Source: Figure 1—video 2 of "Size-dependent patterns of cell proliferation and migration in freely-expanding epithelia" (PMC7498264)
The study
The authors grow MDCK-II dog kidney epithelial cells as millimetre-scale monolayers of set size and shape inside silicone stencils on collagen-coated dishes. After about 18 h they remove the stencil, let the tissue expand into free space, and follow edge motion, cell migration, cell density and cell cycle for about two days.

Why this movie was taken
It is part of the basic description of how the tissue boundary moves after release. It is a single close-up panel of part of one tissue's edge and the empty dish beside it; whether the tissue is from the small (1.7 mm) or large (3.4 mm) group is not stated. The image is greyscale phase contrast (4X objective). The cells carry the FUCCI cell-cycle marker, but no fluorescence is shown here. Frames are 20 min apart; the printed clock runs from 0 to 1220 min. According to the methods, imaging began 30 min after stencil removal. Scale bar 500 µm.

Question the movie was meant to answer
How do the position and shape of the free tissue edge, and the cells near it, change over about the first 20 h of imaging, if at all?

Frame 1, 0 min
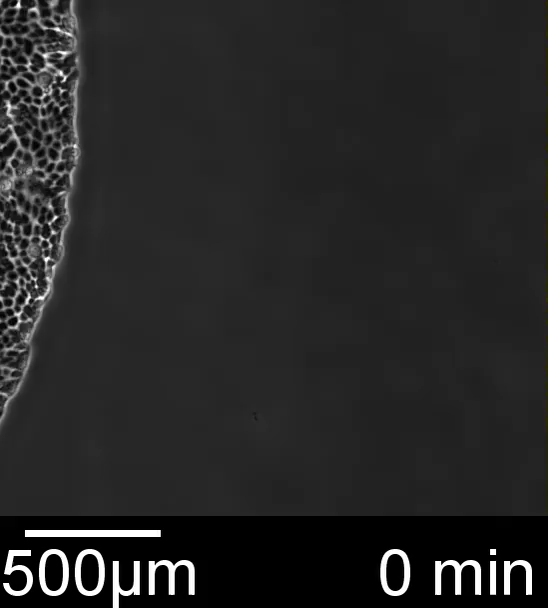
The system is a sheet of MDCK-II kidney epithelial cells, held together by E-cadherin junctions coupled to actomyosin and anchored through integrins to the collagen-coated dish. While the stencil was in place, the outermost cells had a wall beside them; now they face bare, adhesive substrate. In other MDCK-II sheets, margin cells show no clear lamellipodia for the first 30–45 min after release, and leaders then emerge where followers behind them generate high traction (PMC6110746). Growth and division can add cells behind them, but early advance usually depends mainly on migration and spreading. The experiment asks whether the boundary advances, at what pace, and whether it stays smooth or breaks into leader-led fingers.

At this point, about 30 min after release, the tissue still keeps the gently curved outline its stencil gave it. The margin matches one flank of the large (3.4 mm) tissue in the paper's whole-tissue movie; by that movie's scale, the bar printed here spans about 250 rather than 500 µm, so distances in these notes use the smaller value. Phase contrast shows a confluent cobblestone, one cell per roughly 450 µm², right up to the margin. That margin is nearly smooth, with only shallow bumps and no fingers or broad, flat lamellipodia resolved. A few rounded cells within the sheet could be mitotic or being extruded; one frame cannot tell. The edge cells have probably only begun to respond to the free space.

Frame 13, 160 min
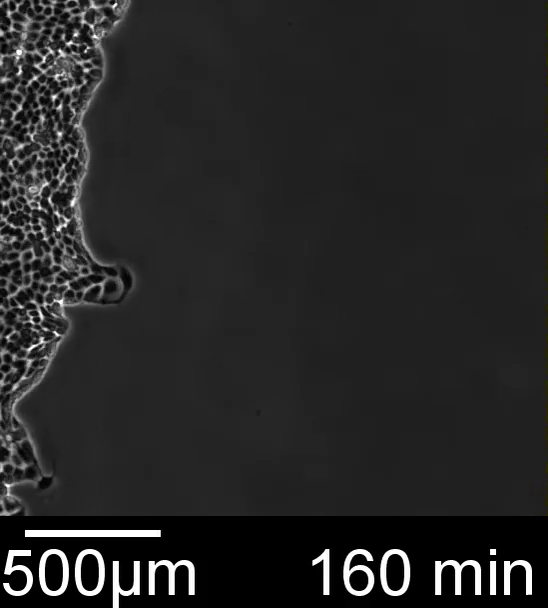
The border cells have left their lag and broken the smooth margin into leader-led fingers, so advance is now local rather than uniform. By 20 min, about 50 min after release, two margin cells bulge outward. The upper one darkens and flattens first, as a spreading cell does in phase contrast, but by 160 min it has sunk into a smooth, bright-rimmed bulge, so early protrusion does not guarantee leadership. The lower one darkens by 60 min and by 160 min caps a multicellular finger, its tip over 100 µm farther out, while the nearby margin has advanced about one cell width or less. A second finger has grown in from beyond the field, farther down the curve.

Followers stay attached behind the crescent-shaped leader, and some are larger than cells in the sheet, so the finger probably lengthens through crawling and spreading. Under three hours is too short for division to supply most of this growth. Traction at the tip probably pulls on followers through E-cadherin junctions; in other MDCK sheets the followers' own pull helps select the leader (PMC6110746). The smooth, concave margins between fingers suggest tension, perhaps from an actomyosin cable, although the bright rim itself could be phase halo.

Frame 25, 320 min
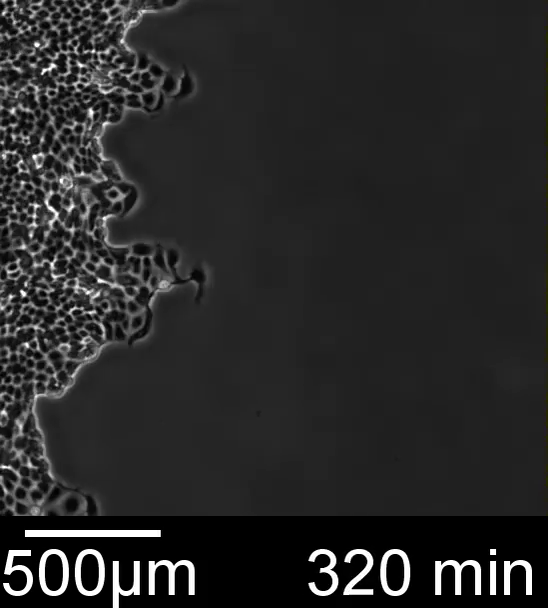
The border is recruiting new leaders, and the first finger is changing from a single-tipped strand into a broad, multi-leader front. A dark, spread cell appears on the upper bulge by 240 min and heads a multicellular finger by 300 min. A smaller finger starts around 260 min from the smooth margin between them, so any actomyosin cable there did not prevent leader formation.

In the oldest finger, the base widens as neighbouring cells join, and large followers still move as a connected group. By 300 min its front cells splay and gaps open between them. By 320 min the foremost cell is joined to the rest only by a thin strand, beside a bright, rounded cell. Leader traction has probably locally outpaced junctional cohesion; rounding of that neighbour, through mitosis or damage, could also have weakened the link. Margins between fingers advance too, but more slowly, so roughness grows.

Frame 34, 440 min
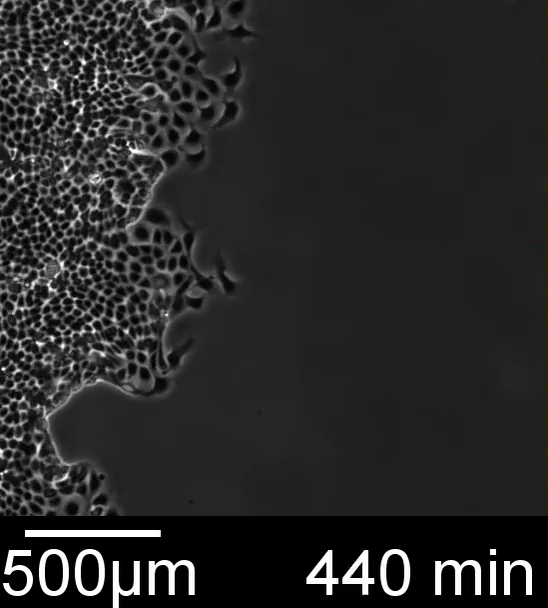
Neighbouring fingers are now merging sideways, so the border advances as broader, multi-leader fronts. The upper finger widens and joins another that enters from above. Its lower flank reaches the small middle finger by about 400 min, bridging their bay, and the enclosed gap closes by 440 min. Large, spread cells now extend several rows behind these fronts, suggesting that followers are spreading and crawling as density falls; division may contribute, but cannot be measured here.

Leader status is reversible: the middle finger's dark, flat tip cell is lost by 340–360 min, leaving a smooth, bright margin. It may have rounded, retracted or been pulled back by tension along that edge. The oldest finger's foremost cell turns side-on to its thin link around 400 min, then lies close to the next cells again, so cohesion is strained but lasting escape is not shown. New protrusive cells appear on its lower flank, while the deep bay below barely advances, perhaps because it lacks leaders.

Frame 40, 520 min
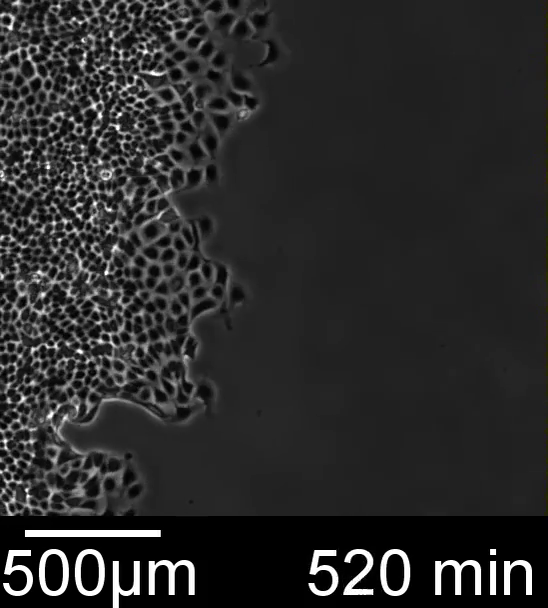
The border is now filling its bays faster than its tips advance, so neighbouring fronts are becoming continuous. The notch above the oldest finger fills by roughly 40–70 µm; between 480 and 500 min a straight margin bridges its inner corner, with a flat cell behind it. Tension along a shared actomyosin edge may straighten it, but flank cells spreading sideways could do the same. The deep lower bay also narrows as both flanks approach, while its inner end advances only about 20 µm. The oldest finger's tip gains about 15 µm.

Cohesion recovers in the oldest finger: its stretched foremost cell shortens and rejoins by 480 min as followers move up behind it, so the earlier separation did not become escape.

Leadership keeps turning over. A crescent-shaped upper leader rounds into a bright sphere at 500 min; by 520 min a dark, spread cell lies beside a smaller bright body there, which fits division better than death. The protrusive cell on the oldest finger's lower flank has folded into a smooth edge by 480 min, while a leader at its lower corner spreads outward.

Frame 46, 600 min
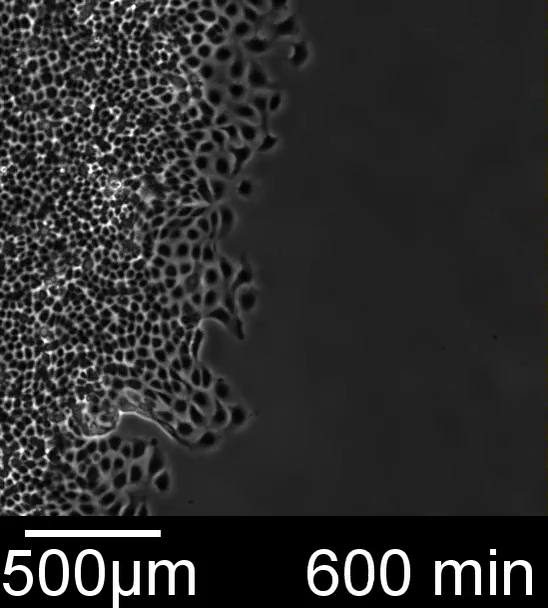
The border is sealing its two deepest bays, so much of this interval's advance comes from neighbouring fronts joining. The lower bay's inner end shifts outward by roughly 100–120 µm as its flanks meet there around 580 min and new junctions probably form. No flat leader is seen at its apex, so flank convergence explains closure better than cells crawling out from the back; edge contraction may help. A bright, disordered patch marks the join, perhaps crowded or folded cells. The upper notch also closes, leaving elongated cells converging on the seam.

Tips advance unevenly: the upper leader and lower corner gain roughly 55–65 µm, the oldest finger's tip only about 20 µm. The upper leader stretches on a thin link at 560 min, then becomes compact again. The bay between the oldest finger's tip and lower corner persists, edged by a cell elongated along the margin, consistent with tension there. The bright, rounded upper cell is gone by 540 min, and two dark cells sit side by side in its place, so it most likely divided and its daughters respread within about 40 min.

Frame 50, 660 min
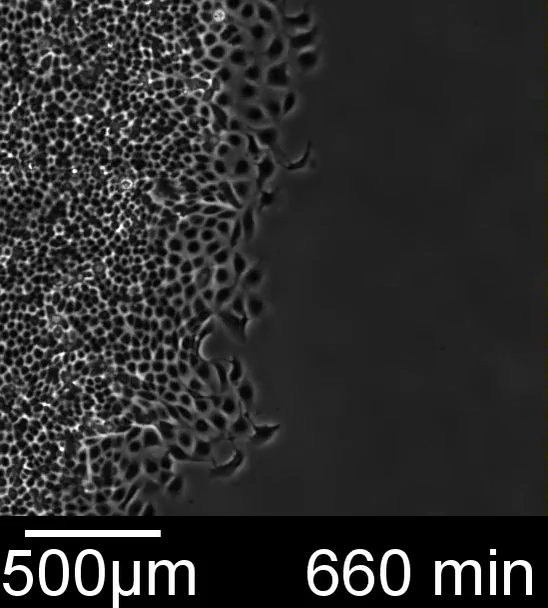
The border has closed its lower bay, mainly through one flank. Cells of the lower group flatten and crawl into the gap by 620 min, meeting the opposite smooth margin by 640 min, while that margin barely moves until then. This refines the earlier picture of flank convergence: lower-flank crawling does most of the work, with little sign that rim contraction drives closure. A bright seam persists at 660 min, so the sheets abut but may not yet have rebuilt flat, mature junctions; they could also overlap or ridge there. The disordered patch behind it shrinks.

The next bay narrows at its mouth, but its inner end stays put, lined by elongated cells, consistent with tension along that edge.

Elsewhere, traction again outpaces cohesion. Two leaders, one in the upper front and one near the lower corner, move about 50–70 µm ahead on thin links, and a crescent-shaped cell at the corner opens a gap behind it. Rejoining or escape is not yet shown. A bright, rounded lower-flank cell at 620 min could be dividing or dying.

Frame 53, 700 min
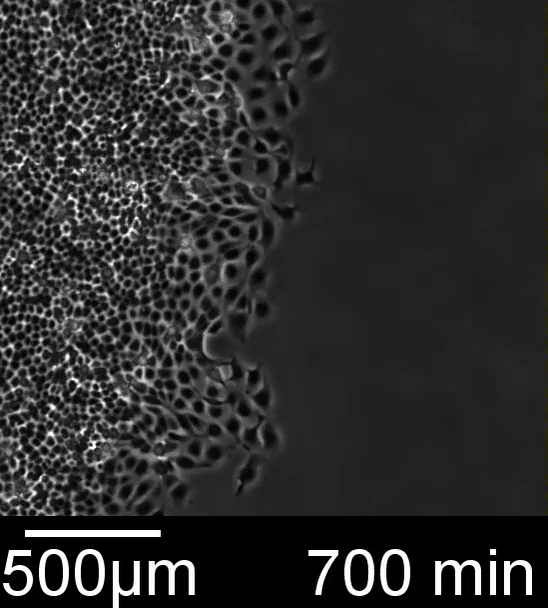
The border is partly restoring cohesion after the last bout of breakaway traction, mostly because followers catch up with their leaders. Near the lower corner, the stretched leader shortens by 680 min and sits against the front at 700 min, while cells behind it advance about 25 µm. The upper leader pulls in its long arms and barely gains ground as neighbours close most of the gap. The crescent-shaped corner cell does the opposite: it stretches, then swings outward with a trailing tail, held at most by a thin link. Escape is therefore possible but not shown.

The bright seam of the closed lower bay largely disappears by 680 min, leaving elongated cells and a small bright patch. Its abutting edges probably flattened and began knitting together, making a lasting ridge less likely.

The remaining bay's smooth inner end again hardly moves. Between the fronts, a small protrusive cell moves out ahead of converging elongated followers. A bright, rounded cell appearing among the followers could be dividing or being extruded.

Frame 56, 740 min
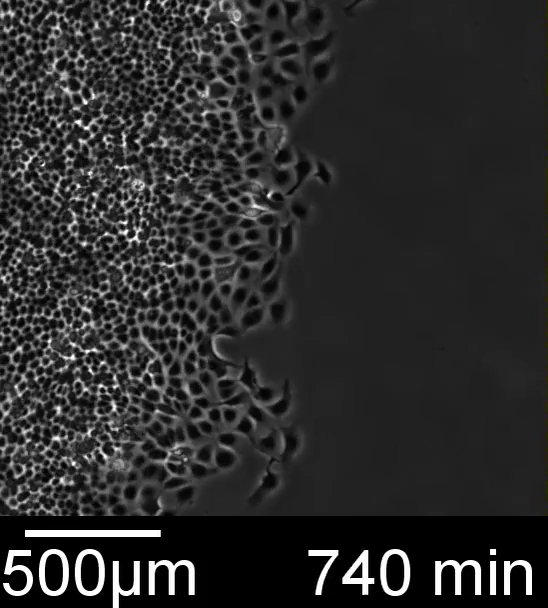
The border now advances with its followers moving almost as one with the tips, so this interval shows collective migration more than bay filling. Around the remaining bay, tips gain roughly 35–40 µm. A bright patch several rows behind the lower front moves about as far, suggesting that followers crawl or are drawn along rather than simply stretching. The bay's smooth inner end also moves out by about 20 µm, refining the view that it is stationary. But it lags its flanks, so the bay deepens; its rounded outline still fits edge tension.

The crescent-shaped corner cell travels with the front on a thin link, making its escape less likely. The upper leader stalls until 720 min, then advances with its follower close behind.

Between the fronts, the small protrusive cell becomes compact, while bright streaks behind it suggest crowding or folding where followers converge. Near the closed lower seam, elongated cells become more polygonal, probably as strain relaxes and junctions rearrange.

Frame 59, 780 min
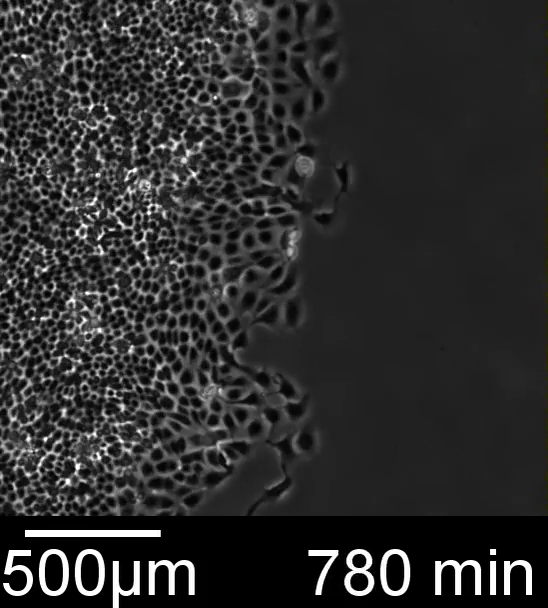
The border keeps advancing as a connected sheet, and its remaining bay now catches up: the inner end gains about 40 µm, against roughly 20–30 µm at the neighbouring tips. The bay's rounded edge becomes a pointed cleft as flank cells occupy it, so the earlier deepening has reversed. Crawling neighbours have probably overcome, or remodelled, any tension along that edge.

The upper leader changes partners rather than escaping. A cell just behind it is bright and rounded by 760 min, probably for mitosis, which would reduce its grip on the substrate; the leader arches around it and by 780 min hangs on a thin link to the cell below. A margin cell nearby also rounds up, then looks lobed, fitting either division or apoptotic blebbing.

Near the lower corner, the crescent-shaped cell stays outside the sheet. Its body is compact at 760 min, then by 780 min it stretches along the margin with a long tail, still tethered by one thin link. The bright streaks between the fronts disappear, suggesting that crowding there has relaxed.

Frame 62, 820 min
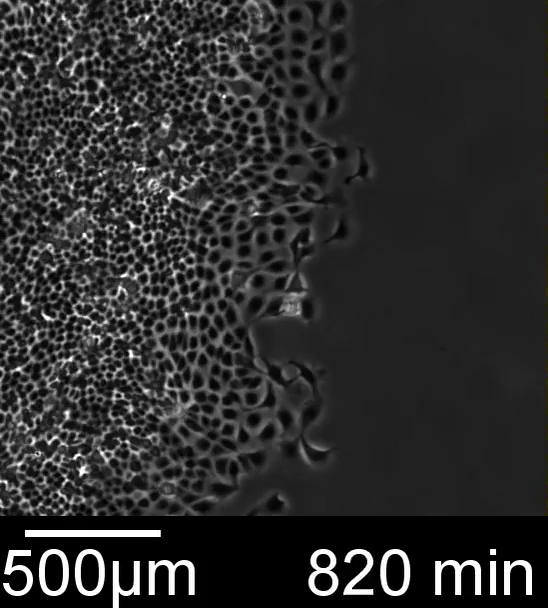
The border's links are now breaking outright while the connected sheet keeps pace behind. The upper leader stands alone by 800 min, with no resolved link, and gains about 35 µm; a follower then extends toward it, so rejoining is possible. Its former partner also leaves the margin, trailing a tail. Near the lower corner, the stretched cell's link to the front has gone by 800 min, and by 820 min it is compact, although cells beyond the field may still hold it.

Cell division probably contributes to this turnover. The lobed margin cell is replaced by two narrow, dark cells at 800 min, favouring division over apoptosis. Two dark cells also take the place of the rounded cell behind the leader by 800 min, while another brightens at a finger tip, perhaps entering mitosis.

The remaining bay advances about 25 µm, matching its flanks. Its cleft becomes a broader, concave end, consistent with renewed edge tension. Elongated cells on its lower flank open small gaps, suggesting strained junctions.

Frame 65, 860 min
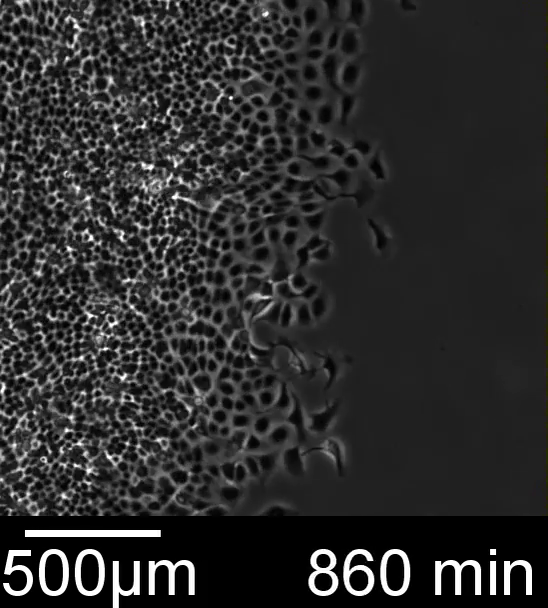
The border is sorting its runaway cells: one rejoins while another truly escapes. The upper leader regains close neighbours by 840 min as its follower catches up, then advances with them. Its former partner loses its tail and crawls about 70 µm alone, over twice the front's 25–30 µm, so single-cell migration without visible junctions is now shown. Below that leader, another cell spreads outward on a thin link.

At the oldest finger's tip, the bright cell gives way to a row of narrow, dark cells by 860 min. That favours division followed by respreading, although compaction of existing neighbours could contribute.

The remaining bay narrows by roughly half while its inner end stays put, ending its recent advance with the flanks. Its smooth, concave rim at 840 min fits edge tension; bright streaks then appear at its upper corner, perhaps folded or contracting cells. On the lower flank, a ring of linked cells breaks open by 840 min, turning a gap into free margin, so junctions there are failing under strain.

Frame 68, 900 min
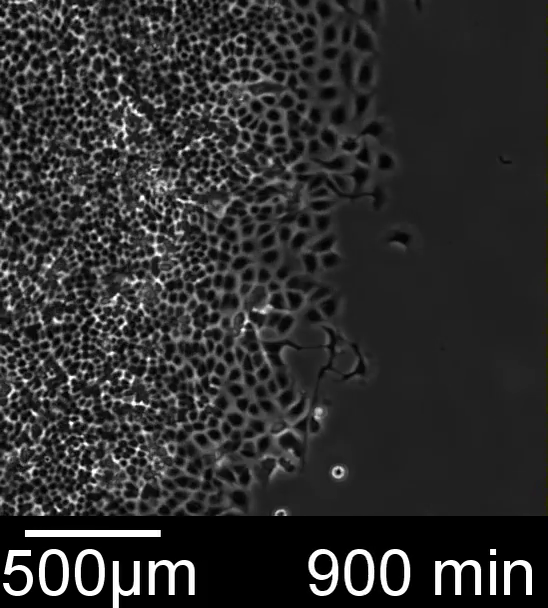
The lower front is losing its grip while much of the border keeps crawling. Two spread leaders near the lower corner become small, bright spheres by 880 min, and a neighbour behind them becomes round and mottled. Mitosis or strain-related detachment could each explain this. By 900 min one sphere has changed into two bright lobes beside a small dark cell, which favours division; the other persists without respreading. With that traction gone, the connected margin there barely advances, whereas the upper margin gains about 30 µm and the oldest finger's tip about 20 µm.

The remaining bay nearly closes at its back: a lower-flank cell flattens toward the oldest finger, leaving a bright seam behind it. Farther out, cells pull into a web, with one taut strand reaching roughly 180 µm to the lower corner by 900 min. The web partly encloses a new gap, so the links broken open at 840 min did not end cohesion on this flank; stretched junctions probably still carry load.

The escaped cell rounds its outline and advances about 35 µm, still alone.

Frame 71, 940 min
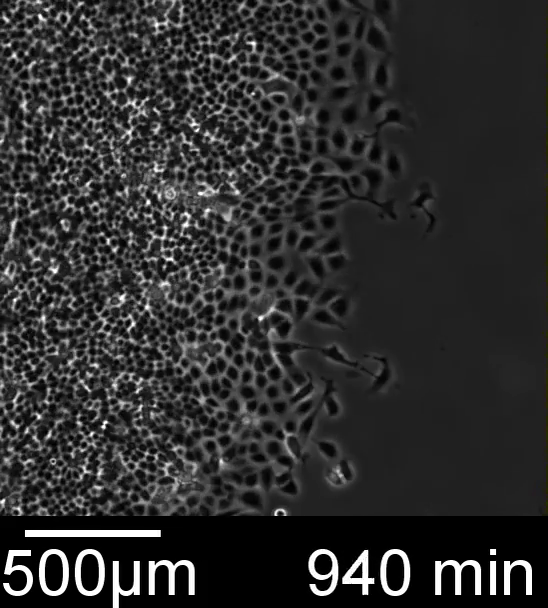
The border loses a long tensile link, yet its leaders keep pulling. The strand to the lower corner parts by 920 min, and an elongated cell remains at the corner. The web opens into a chain from the lower flank, whose front cell advances about 40 µm by 940 min. Load once spread over several links is probably now carried along one path, and the partly enclosed gap is free margin again.

Division now looks the better explanation for the rounded lower cells. One sphere gives way by 940 min to two closely paired bodies, one dark and partly spread. The other disappears by 920 min, leaving two dark cells that then move apart, which fits daughters respreading. Division could therefore explain the brief loss of traction; the connected margin nearby advances again by roughly 25 µm.

The upper margin gains about 30 µm, the oldest finger's tip only about 20 µm. The escaped cell moves outward and along the border, stretching into two lobes by 940 min, with no visible link to the nearby leader.

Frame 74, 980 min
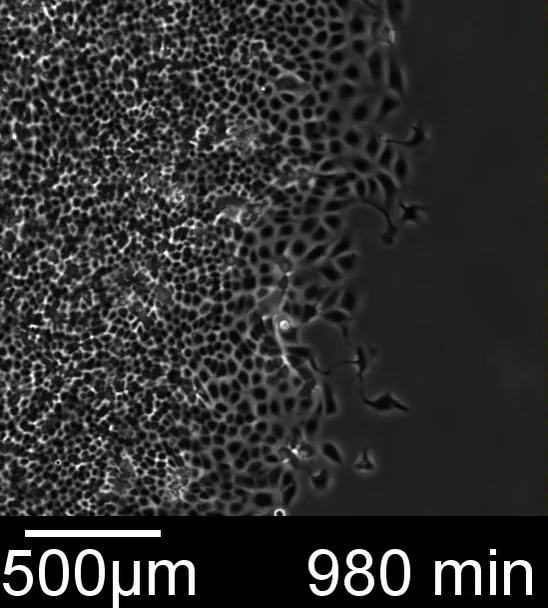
The border's pull is turning sideways in places, and partly lost links are re-forming. The lower-flank chain swings along the border: its front cell stretches by 960 min and trails a thin tail, while the cell behind moves out about 45 µm by 980 min. A pointed cell on the oldest finger extends toward that second cell, nearly enclosing a rounded gap about 80–90 µm across. Its smooth rim fits edge tension; the bright seam behind it persists, so those cells may still be crowded or ridged.

The escaped cell reverses, moving roughly 25 µm back and sending an arm toward the sheet; contact is not resolved. The nearby leader moves along the border on a curved tail, whereas one above it gains about 50 µm on a thin link.

The upper margin and the oldest finger's tip each advance about 20 µm. Near the lower corner, a small cell now sits apart. Bright, rounded cells at three sites could be dividing or dying.

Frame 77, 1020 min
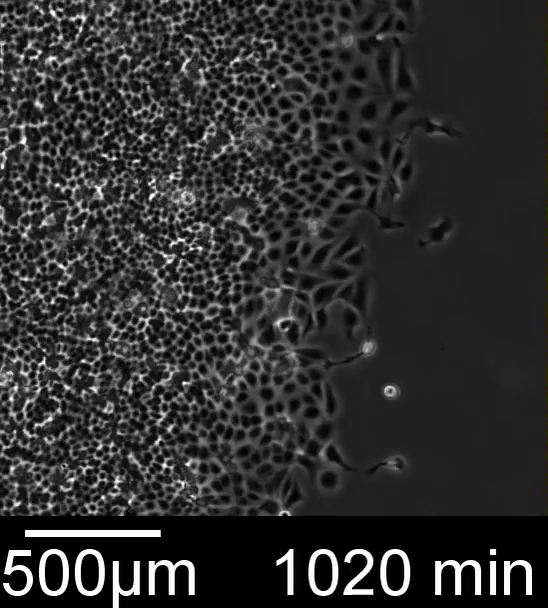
The lower-flank chain is losing its active pull as its leaders round up in sequence. Its front cell is a bright sphere by 1000 min, and the cell behind it rounds by 1020 min after advancing about 35 µm. Earlier spheres here gave pairs, so mitosis is plausible; detachment or death remains possible. The second sphere still holds thin links to both the chain and the oldest finger's pointed cell, so rounding has not cut its contacts. Finger cells move into the rounded gap, while the seam behind it breaks up, probably as crowding eases.

Leader links remain transient. The escaped cell bends toward the nearby leader at 1000 min but then moves off alone, so its brief reversal did not become rejoining. An upper leader stretches outward on a long, thin tail. Near the lower corner, a stretched link joins the small separate cell to the front at 1000 min and parts by 1020 min.

The upper margin and oldest finger's tip still gain roughly 20 µm; the margin below the chain barely advances.

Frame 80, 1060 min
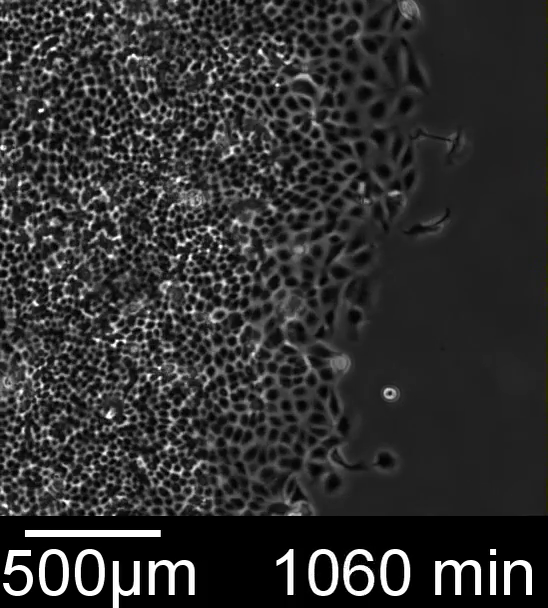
The lower-flank chain has collapsed back into the sheet, showing that its links were under tension. By 1040 min the second sphere loses its link to the oldest finger and lands against the margin, roughly 70 µm back, while the strand behind it disappears. Rounding probably weakened its substrate grip, as mitotic entry does in other cells by dismantling focal adhesions (PMC9106588), so contractile links could pull it home. The earlier view that rounding left its contacts intact held only briefly. By 1060 min it is broader and mottled, but daughters are not resolved. The first sphere stays round and in place for at least 60 min; prolonged mitosis, reversible rounding and death all remain possible.

Near the lower corner, the separate cell flattens and moves slightly back while its neighbour reaches out, apparently restoring contact. The upper leader fans out on a taut tail. The escaped cell stretches into two lobes, then shortens nearer the sheet, still without resolved contact.

The upper margin and the oldest finger's tip each gain about 15–20 µm; bright folds at the former seam largely flatten.

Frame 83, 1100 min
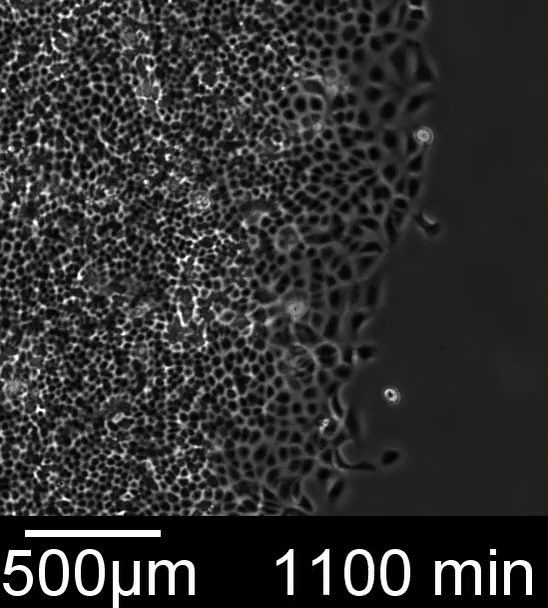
The border is pulling its stray cells home. The upper leader, fanned out on its taut tail at 1060 min, is by 1080 min a bright sphere against the margin, roughly 60 µm back near the tail's anchor. As with the collapsed chain, a cell losing its grip was probably retracted by its contractile link; mitosis or damage could have triggered the rounding. The escaped cell sends a tail toward the sheet, then shortens and touches the margin by 1100 min, so its long separation appears to end.

The sphere that landed on the lower margin gives way to small, dark cells, one moving outward, favouring division. A bright cell at the upper edge likewise becomes two dark ones. The first sphere is still rounded after 100 min but slightly oval by 1100 min; slow mitosis fits, and damage is not excluded.

Near the lower corner, the restored contact appears to open again. The connected margin still gains roughly 15–20 µm at the upper front and oldest finger.

